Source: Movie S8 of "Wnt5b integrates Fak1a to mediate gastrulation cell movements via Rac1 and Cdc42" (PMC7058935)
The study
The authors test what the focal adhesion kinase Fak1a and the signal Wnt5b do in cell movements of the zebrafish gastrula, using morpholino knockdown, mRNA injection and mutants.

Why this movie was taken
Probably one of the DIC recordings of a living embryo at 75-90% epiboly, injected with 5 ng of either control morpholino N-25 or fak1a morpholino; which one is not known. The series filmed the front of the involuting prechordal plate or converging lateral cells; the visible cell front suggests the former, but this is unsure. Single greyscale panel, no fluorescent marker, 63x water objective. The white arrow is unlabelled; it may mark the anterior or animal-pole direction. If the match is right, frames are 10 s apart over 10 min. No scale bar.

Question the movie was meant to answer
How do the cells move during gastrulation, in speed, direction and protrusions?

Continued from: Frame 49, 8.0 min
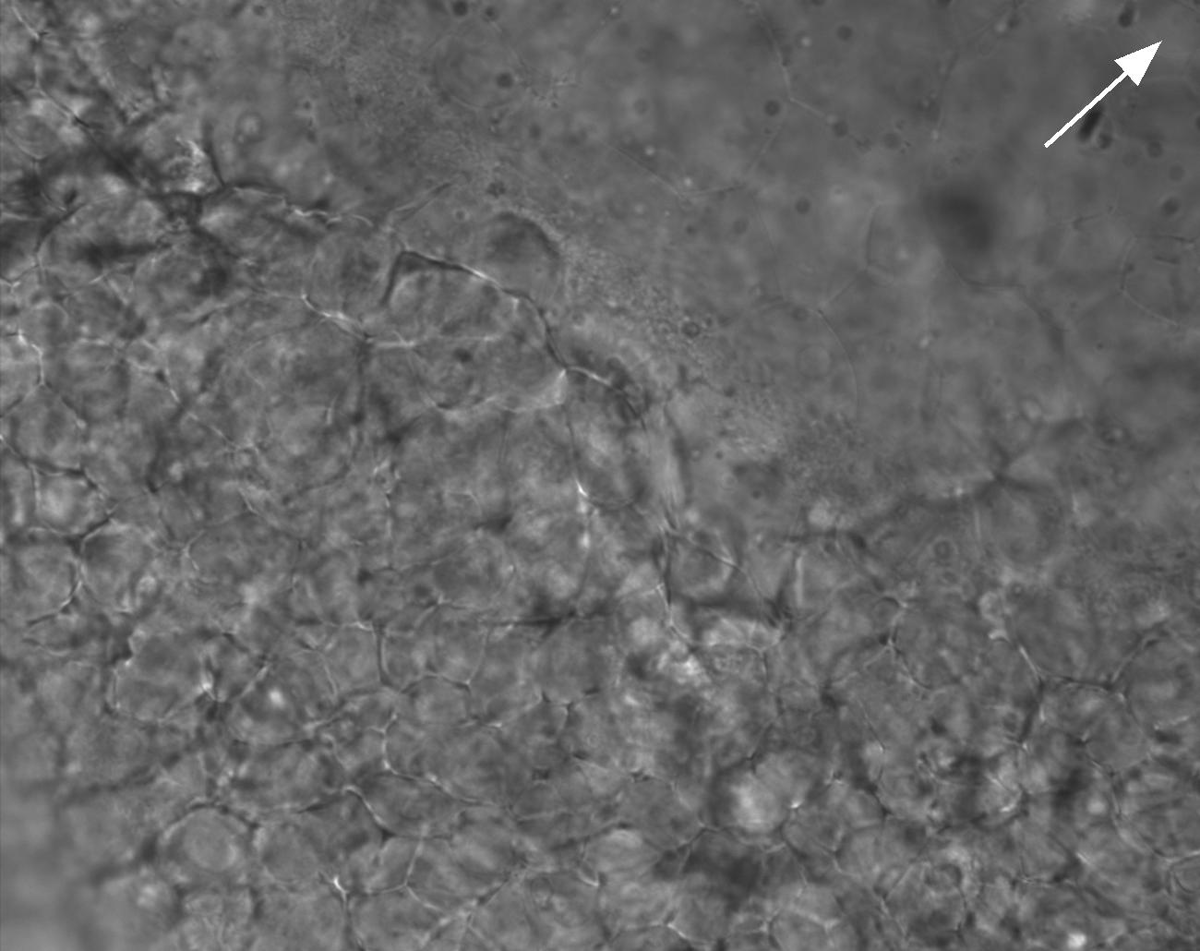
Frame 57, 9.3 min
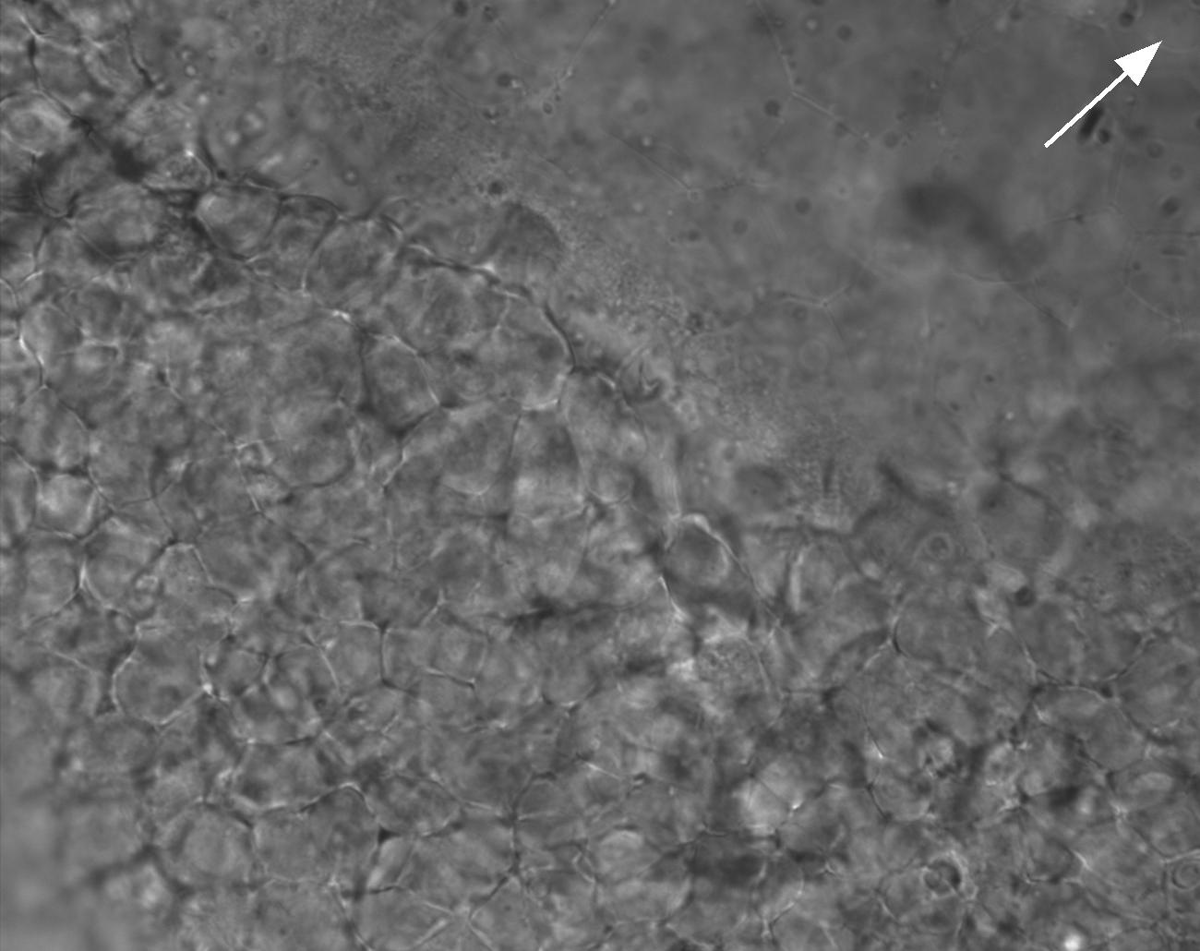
The front cells keep reshaping and holding contact while the sheet stays almost in place. Where the front meets the looser zone, an angular cell outline at 8.0 min becomes a smooth, nearly round profile by 8.5 min and stays there through 9.3 min. A cell rounding up as cortical tension exceeds its adhesion to neighbours would look like this, as would a large, lasting bleb; a deeper cell coming into focus is also possible.

Just above it, the broad pale lobe that has lain beside the oval front cell since about 4.5 min shows a rounded tip at 8.7 min. The tip is indistinct by 9.0 min while the body of the lobe stays, so only its end extends and retracts, or passes through focus, on a longer-lived protrusion or thin cell. Small curled projections lie ahead of the neighbouring front cell at 9.3 min, without visible traction. The round disc ahead of the upper front keeps drifting away from the front border in step with the granular yolk cytoplasm, which further favours a yolk syncytial nucleus over a protrusion.

Many polygonal outlines emerge behind the front together, which points to refocusing rather than new contacts. Net advance remains undetectable, so Fak1a's role stays unresolved.

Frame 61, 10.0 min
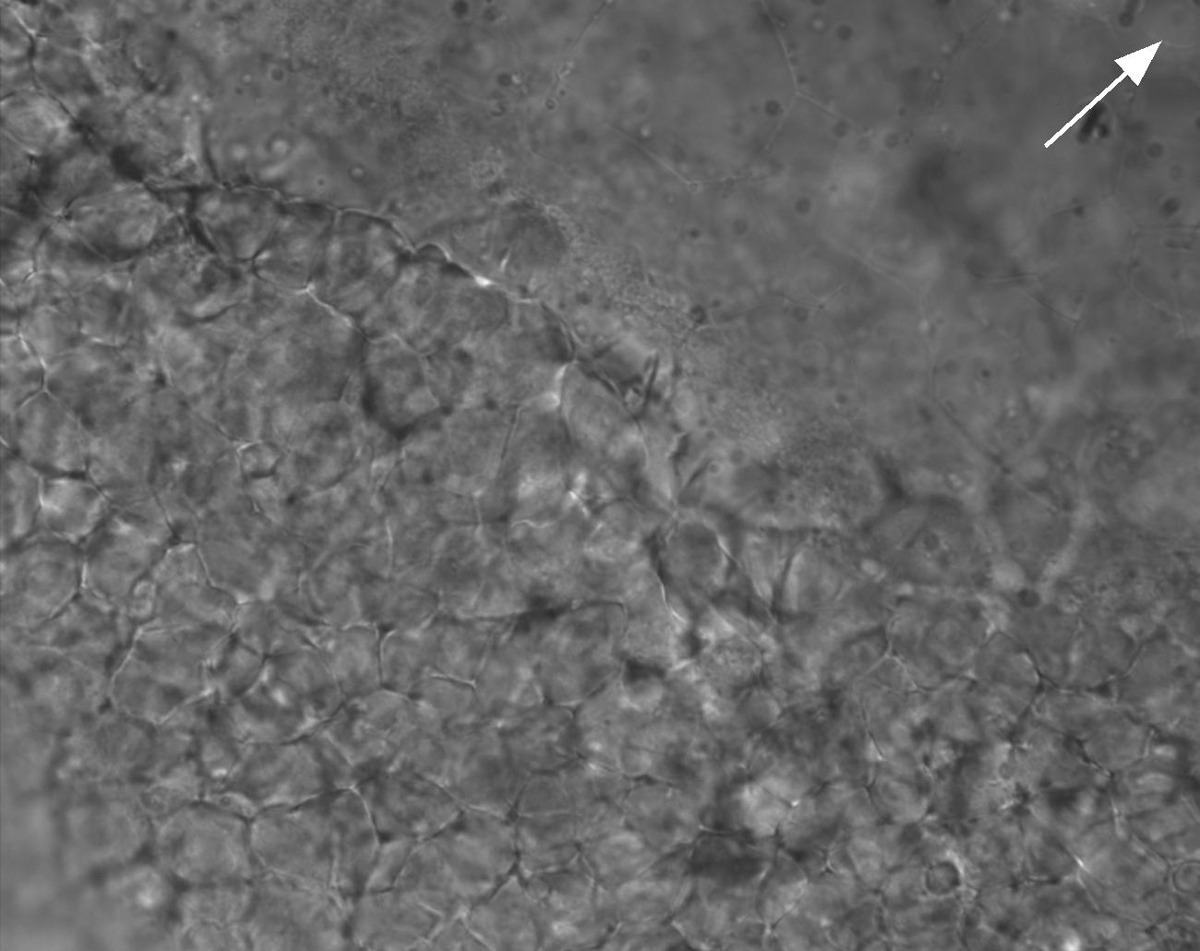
The front cells end the recording still probing ahead without carrying the sheet forward. The curled projections at 9.3 min give way to straighter, thin spikes by 9.8 min, and these persist at 10.0 min at the edge of a flat lobe-like area. A second slender pair appears beside the next front cell by 9.8 min. Both sets point roughly along the arrow, so they probably represent actin-based filopodia or folds of a thin lamella, but the cell junction just behind the first set does not follow them, so no traction is evident.

Behind the rounded cell, a smooth bulge seen at 9.7 min becomes an angular border within about 10 s, fitting a brief bleb or a lobe pressed against neighbours. The rounded cell keeps its shape while its rim dims, which weakens the large-bleb reading and favours a whole cell.

Neighbours mostly stay together. The movie shows active edges with little net migration, and cannot by itself reveal whether Fak1a was depleted.

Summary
A cohesive mesendoderm sheet, probably prechordal plate, keeps its front cells reshaping and probing while the sheet barely advances in the field of view. In zebrafish generally, such cells crawl between ectoderm and yolk syncytial layer, with integrins gripping matrix and cadherins holding neighbours together.

At 0.0 min the front is partly smooth and partly loose and rounded, with one thin spike. The spike lengthens, swings back onto the margin by 1.3 min and is lost by 1.5-1.7 min; by 2.7 min front cells share a smoother border. Thin processes appear near 3.0-4.0 min and soon fade. A broad pale lobe lies beside one front cell from about 4.5 min onward. At 5.3 min a bleb-like cap appears and is gone by 5.7 min. A continuous margin is sharp at 6.7 min and has partly broken up by 8.0 min. A profile is round from 8.5 through 10.0 min, when thin spikes also point roughly along the arrow. Most cells behind keep their neighbours. Focus changes throughout, so some apparent shape changes may be different depths of the same cells.

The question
Partly answered. The front cells form thin processes (0.0-1.3, 3.0-4.0 and 9.8-10.0 min), a brief bleb-like cap (5.3 min) and one long-lived broad lobe (from 4.5 min). Several thin ones point roughly along the arrow, but none visibly pulls its cell body forward. Speed is low: along most of the front the border moves no more than about a tenth of a cell diameter along the arrow in 10 min, and the clearest forward extension is the pale lobe, about half a cell. The same kind of measurement in Movie S2 of this study shows a front advancing about 1.3-1.5 cell diameters in 61 frames, so such movement would have been seen here. A control prechordal plate front at about 2.3 µm/min in early gastrulation (PMC4339552) would cover some 23 µm in 10 min. The standstill could reflect Fak1a loss, a later stage or another region of the embryo. Cell direction is not resolved, because cell bodies hardly move and the arrow is undefined. Without the morpholino's identity and a matched control, the movie cannot show what Fak1a does.

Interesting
1. Enveloping-layer vertices slide steadily, obliquely to the arrow, by about half a deep-cell diameter (0.0-10.0 min), and the granular yolk cytoplasm ahead of the front moves almost the same distance and way, while deep junctions far behind the front hardly move. The sheet may be shearing against both its roof and its floor, and relative to them its front falls back. A slow roll of the embryo with deep cells moving the other way is another reading. High confidence in the motion, low in the cause. Test: membrane and nuclear markers, tracking each layer in 3D against the yolk.

2. A dim disc just ahead of the front, present at 0.0 min and seen as round by 8.0-10.0 min, moves with the yolk granules and not with the front. It is probably a yolk syncytial nucleus; a similar disc sits in granular yolk in Movie S1. Moderate confidence. Test: a yolk syncytial nuclear marker with mosaic membrane labelling.

3. A blunt cap and thin spikes occur along the same front at different times. In zebrafish mesendoderm progenitors, runs go with directed actin-rich protrusions and tumbles with more blebbing (PMC5010735), so front cells here may be switching between the two without making a run. Low confidence, because of refocusing. Test: mosaic Lifeact and membrane imaging, with myosin or Arp2/3 inhibition.

